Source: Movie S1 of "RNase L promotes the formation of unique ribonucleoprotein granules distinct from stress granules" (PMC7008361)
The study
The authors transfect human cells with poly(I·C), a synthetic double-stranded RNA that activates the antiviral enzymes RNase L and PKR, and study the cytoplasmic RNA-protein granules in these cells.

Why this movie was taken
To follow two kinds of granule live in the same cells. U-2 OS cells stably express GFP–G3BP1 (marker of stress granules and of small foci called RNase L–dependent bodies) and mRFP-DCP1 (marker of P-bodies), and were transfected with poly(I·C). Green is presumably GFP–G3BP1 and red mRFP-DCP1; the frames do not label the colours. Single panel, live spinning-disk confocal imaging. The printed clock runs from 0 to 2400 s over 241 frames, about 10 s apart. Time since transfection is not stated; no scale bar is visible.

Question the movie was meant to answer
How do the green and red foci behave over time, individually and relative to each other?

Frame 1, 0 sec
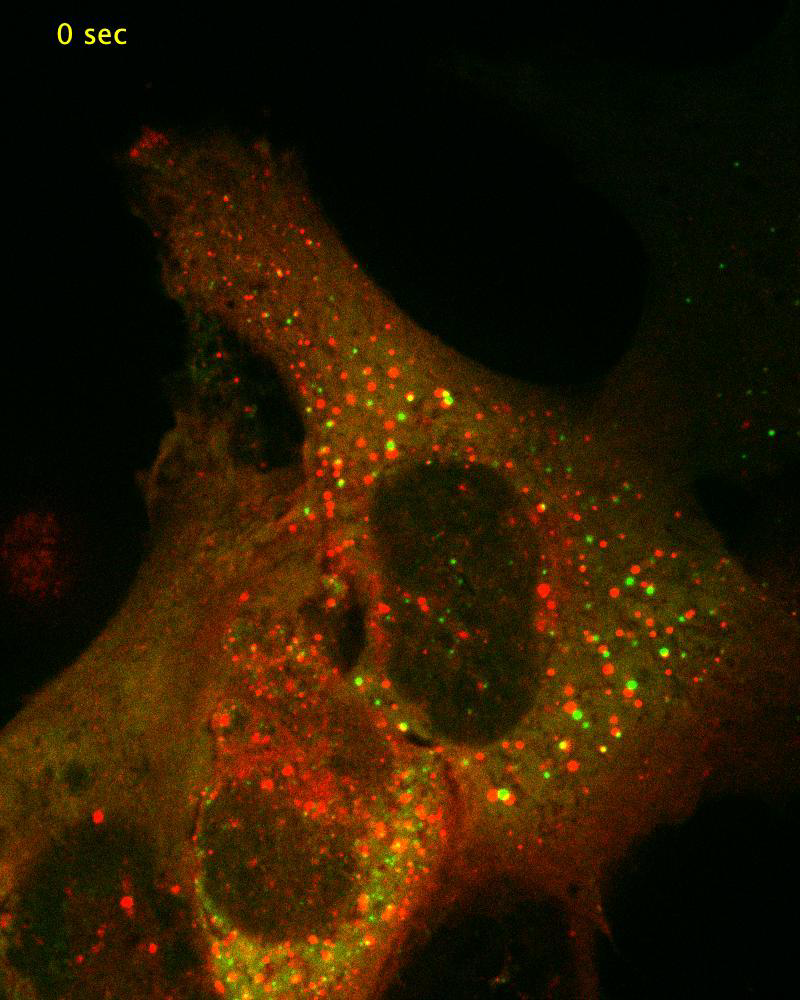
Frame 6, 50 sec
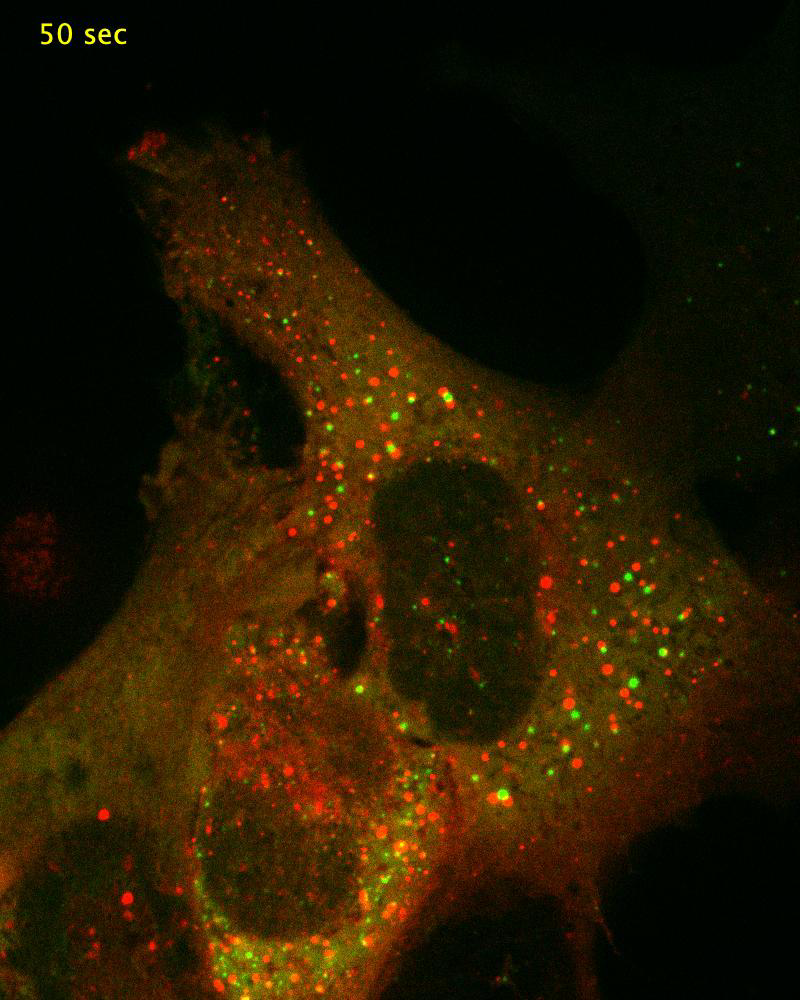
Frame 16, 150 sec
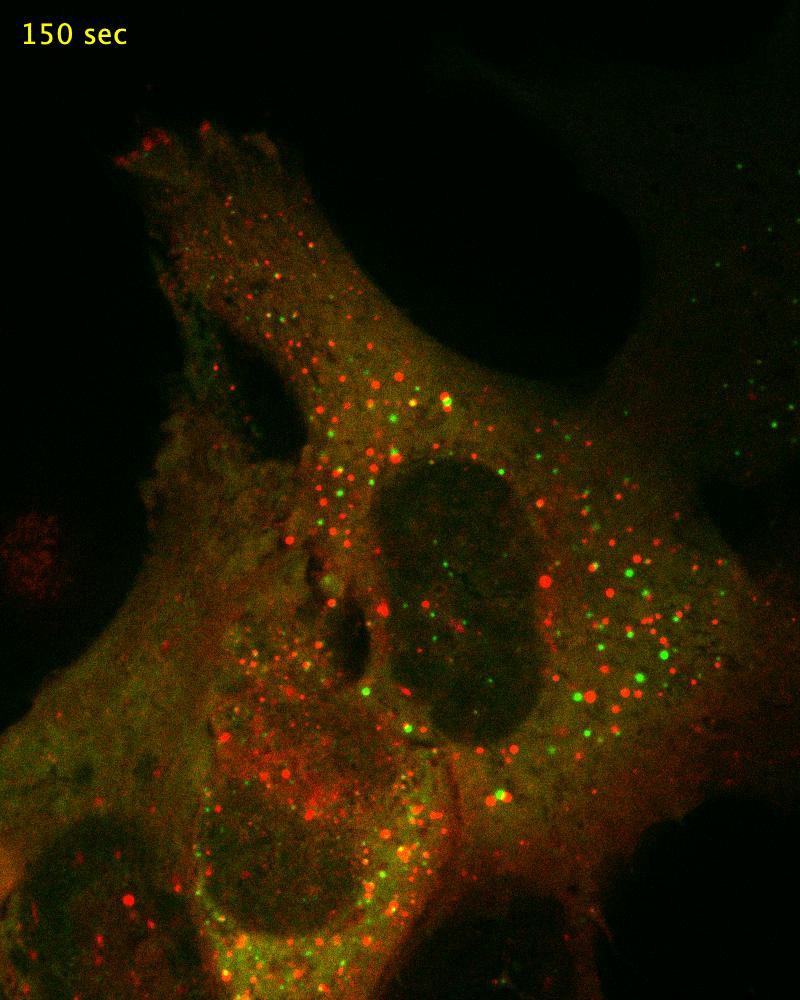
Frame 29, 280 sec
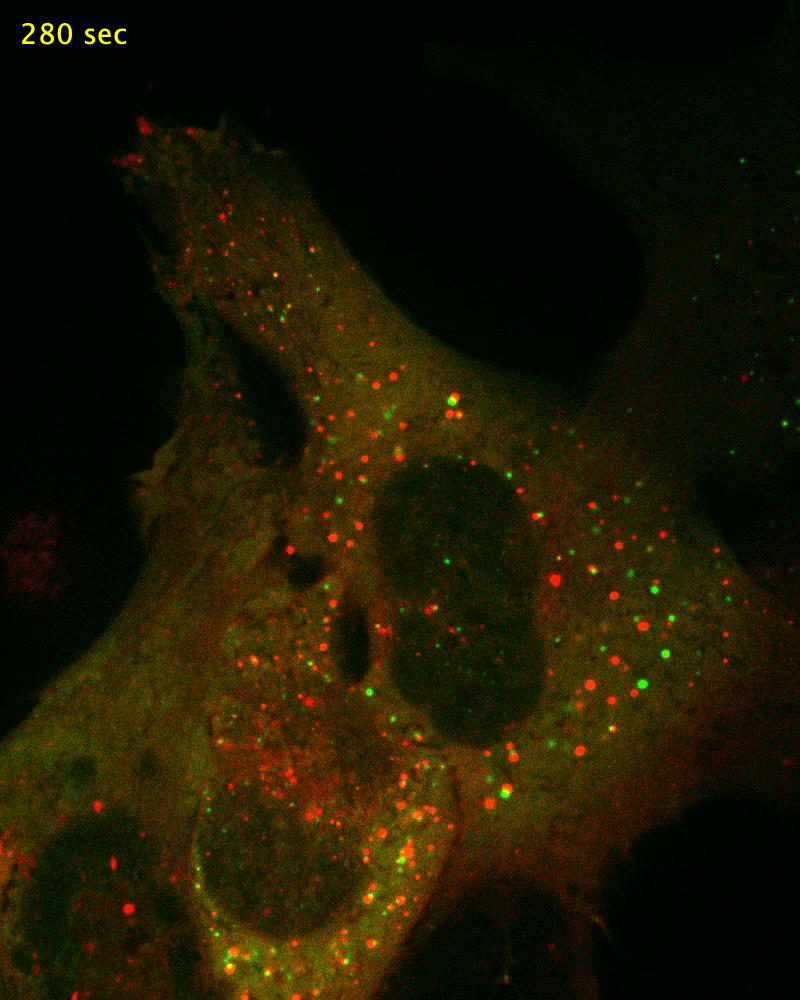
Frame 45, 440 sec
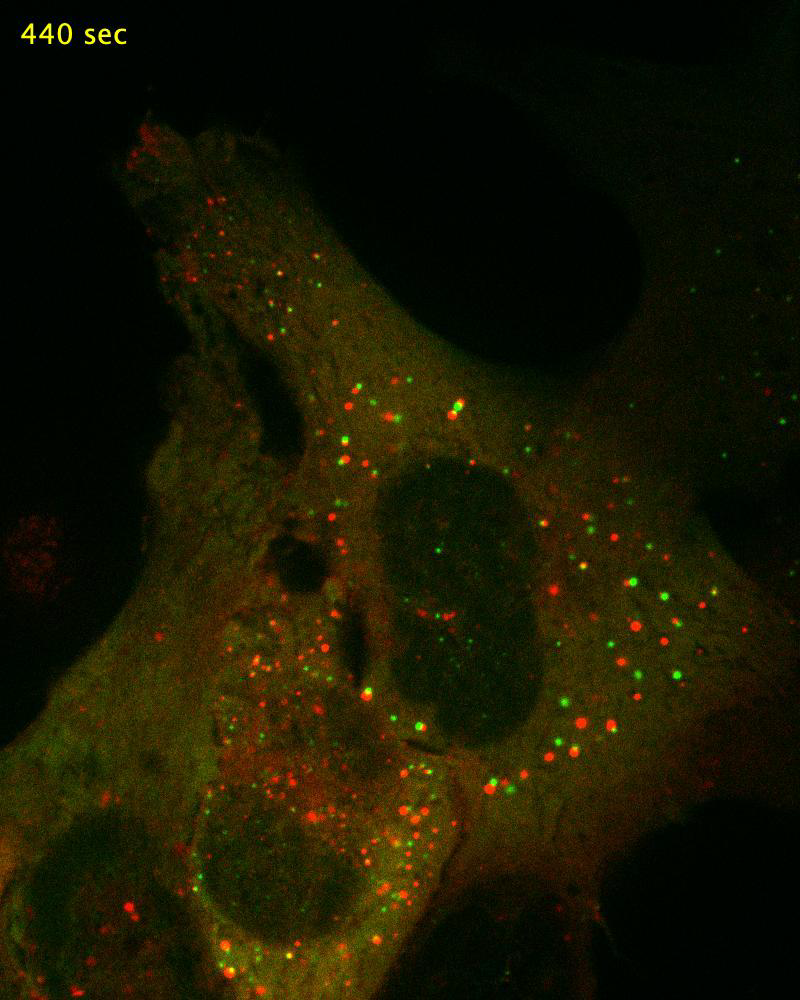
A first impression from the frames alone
P-bodies decline more lastingly than G3BP1 bodies in the large cell while the compact cell keeps both. The frames show DCP1 foci dense around the large nucleus at 0 s and sparse after about 1000 s. Late in the movie (about 1850-2400 s), many sharp, bright G3BP1 bodies are visible in the same cytoplasm with few DCP1 foci. The compact cell, imaged and bleached with it, still shows clear P-bodies. A plane that left the bodies should not selectively hide DCP1 while G3BP1 bodies are sharp, so focal drift alone explains the late state less well. Inference: P-bodies may partly dissolve or coarsen in this cell, or weaker P-bodies may bleach below detection. Reported unchanged P-bodies after RNase L activation in A549 cells make real loss unexpected.

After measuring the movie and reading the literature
P-bodies in one cell outfade G3BP1 bodies
In 1 large human cell treated with synthetic double-stranded RNA, P-bodies disappeared from the imaged plane about twice as much as G3BP1 bodies over roughly 18 minutes, beyond what bleaching predicts, but a single plane cannot show whether they dissolved or moved out of focus.

The first reader saw P-bodies (DCP1, red) thin out around the large nucleus while G3BP1 bodies (green) stayed, and both kinds persist in a compact neighbour. What matters biologically, whether P-bodies dissolved, needs z-stacks, low light and an unbleached marker; none exists here, so I cannot tell.

What is seen, in 1 of 1 large cell, is a fall beyond bleaching. Red bleaches more than fourfold. I dimmed early frames to the late cytoplasmic level, added matching noise, and treated both colours alike. At 1060 s the large cell keeps 0.27 of expected red foci but 0.59 of expected green; at 2360 s, 0.33 and 0.48. Starting from 280 s the excess at 1060 s remains (0.44 versus 0.68), but late unfiltered red equals green. Only after removing foci that may be green leakage is late red lower (0.26-0.30). So the selective loss is about 1.5- to 2-fold, clear near 1060 s, and its lasting nature is uncertain.

Several results go against selective P-body dissolution. The compact cell keeps both colours in its upper part only; its rim loses both, and green more than red (0.26 versus 0.47). Foci over the large nucleus fall in both colours. Both nuclear outlines shrink together and recover, and green foci widen. These suggest a change of focus or cell shape. The apparent loss of P-body partners from G3BP1 bodies is reproduced by simulated bleaching with the same filter, so I withdraw it. If foci bleach faster than cytoplasm, late counts are explained, though those near 1000 s are not. In favour of real loss, bright foci also decline, red does not recover with the nuclear outline, and tracked survivors do not fade faster than cytoplasm.

I put focus or shape change without real loss at about 50%, and real partial loss or fusion at about 30%. Selective loss repeats in 0 of 2 other movies with the marker: in the stress-granule movie 1 of 2 cells halves its P-bodies as its in-plane area halves, and in the small crop green falls more. A role for RNase L is not shown.

The authors report unchanged P-bodies in fixed A549 cells and use the live movie for stable docking. A later study found no significant change in P-body number or volume. I found no live count over time in the passages read or the searches. This is a weak lead, not evidence against them.

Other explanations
1) Real partial loss or fusion of P-bodies in the large cell, about 30%. For: excess red loss near 1060 s; bright foci also fall, 30 (280 s) to 6; survivors brighter relative to cytoplasm, 0.79 to 1.61. Against: late excess depends on the leakage filter; pairing test came out negative (below); 1 cell; the compact rim goes the other way, losing more green.
2) Bleaching or leakage bias alone, about 15%. For: red falls more than 4-fold; if foci lose contrast twice as fast as cytoplasm the late expected counts fall to 23 (1800 s) and 6 (2380 s), at or below the 19 and 18 observed. Against: 23 seen versus 50 expected at 1000 s even then; tracked foci fade no faster than cytoplasm (survivor bias).
3) Coarsening with no loss of material, about 5%: 17 of 217 ended long red tracks end next to another focus; 122 end abruptly, unresolved; summed red contrast over base falls 66 to 17 (leakage-filtered).
4) RNase L-driven dissolution, under 5%: contradicted by published fixed counts; a cell without such bodies also declines.
Light damage could cause a real loss; untestable here.

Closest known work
PMC9058542 (opened, passages): nearest; P-body number and volume not significantly changed by RNase L in fixed A549 after 5 h poly(I:C), N=4, even with RNase L fused to Dcp1. PMC7008361 (source, opened, passages): same cells and markers; unchanged P-bodies in fixed A549, stable association live. PMC13426940 (opened, passages): RNase L-dependent bodies distinct from DCP1B P-bodies; no P-body loss in passages read. PMC3534667 and PMC13679326 (abstracts only): P-bodies disassemble before mitosis, or by a viral N protein; different triggers. Left as new: only a within-movie fall of in-plane P-bodies in 1 U-2 OS cell beyond bleaching; it does not contradict these papers.

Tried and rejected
Pairing as evidence: the share of green foci with a clean red partner falls from 0.57 to 0.24 in the large cell, but simulated bleaching with the same leakage filter gives 0.18-0.32 at 2360 s, so the fall is explained without loss of partners; without the filter the observed share is 0.71. Withdrawn.
The 9-fold filtered red fall overstates loss because the filter bites harder on bleached red; replaced by observed/expected ratios.
Counts scaled only to cytoplasm gave a false late rise (81) from noise. Red at most late green foci is partly leakage (red/green 0.3-0.4 in the dim neighbour). First nuclear segmentation failed, redone. Two runs returned nothing and were rerun (23, 41). Rim counts before about 280 s are unreliable (bright cytoplasm).

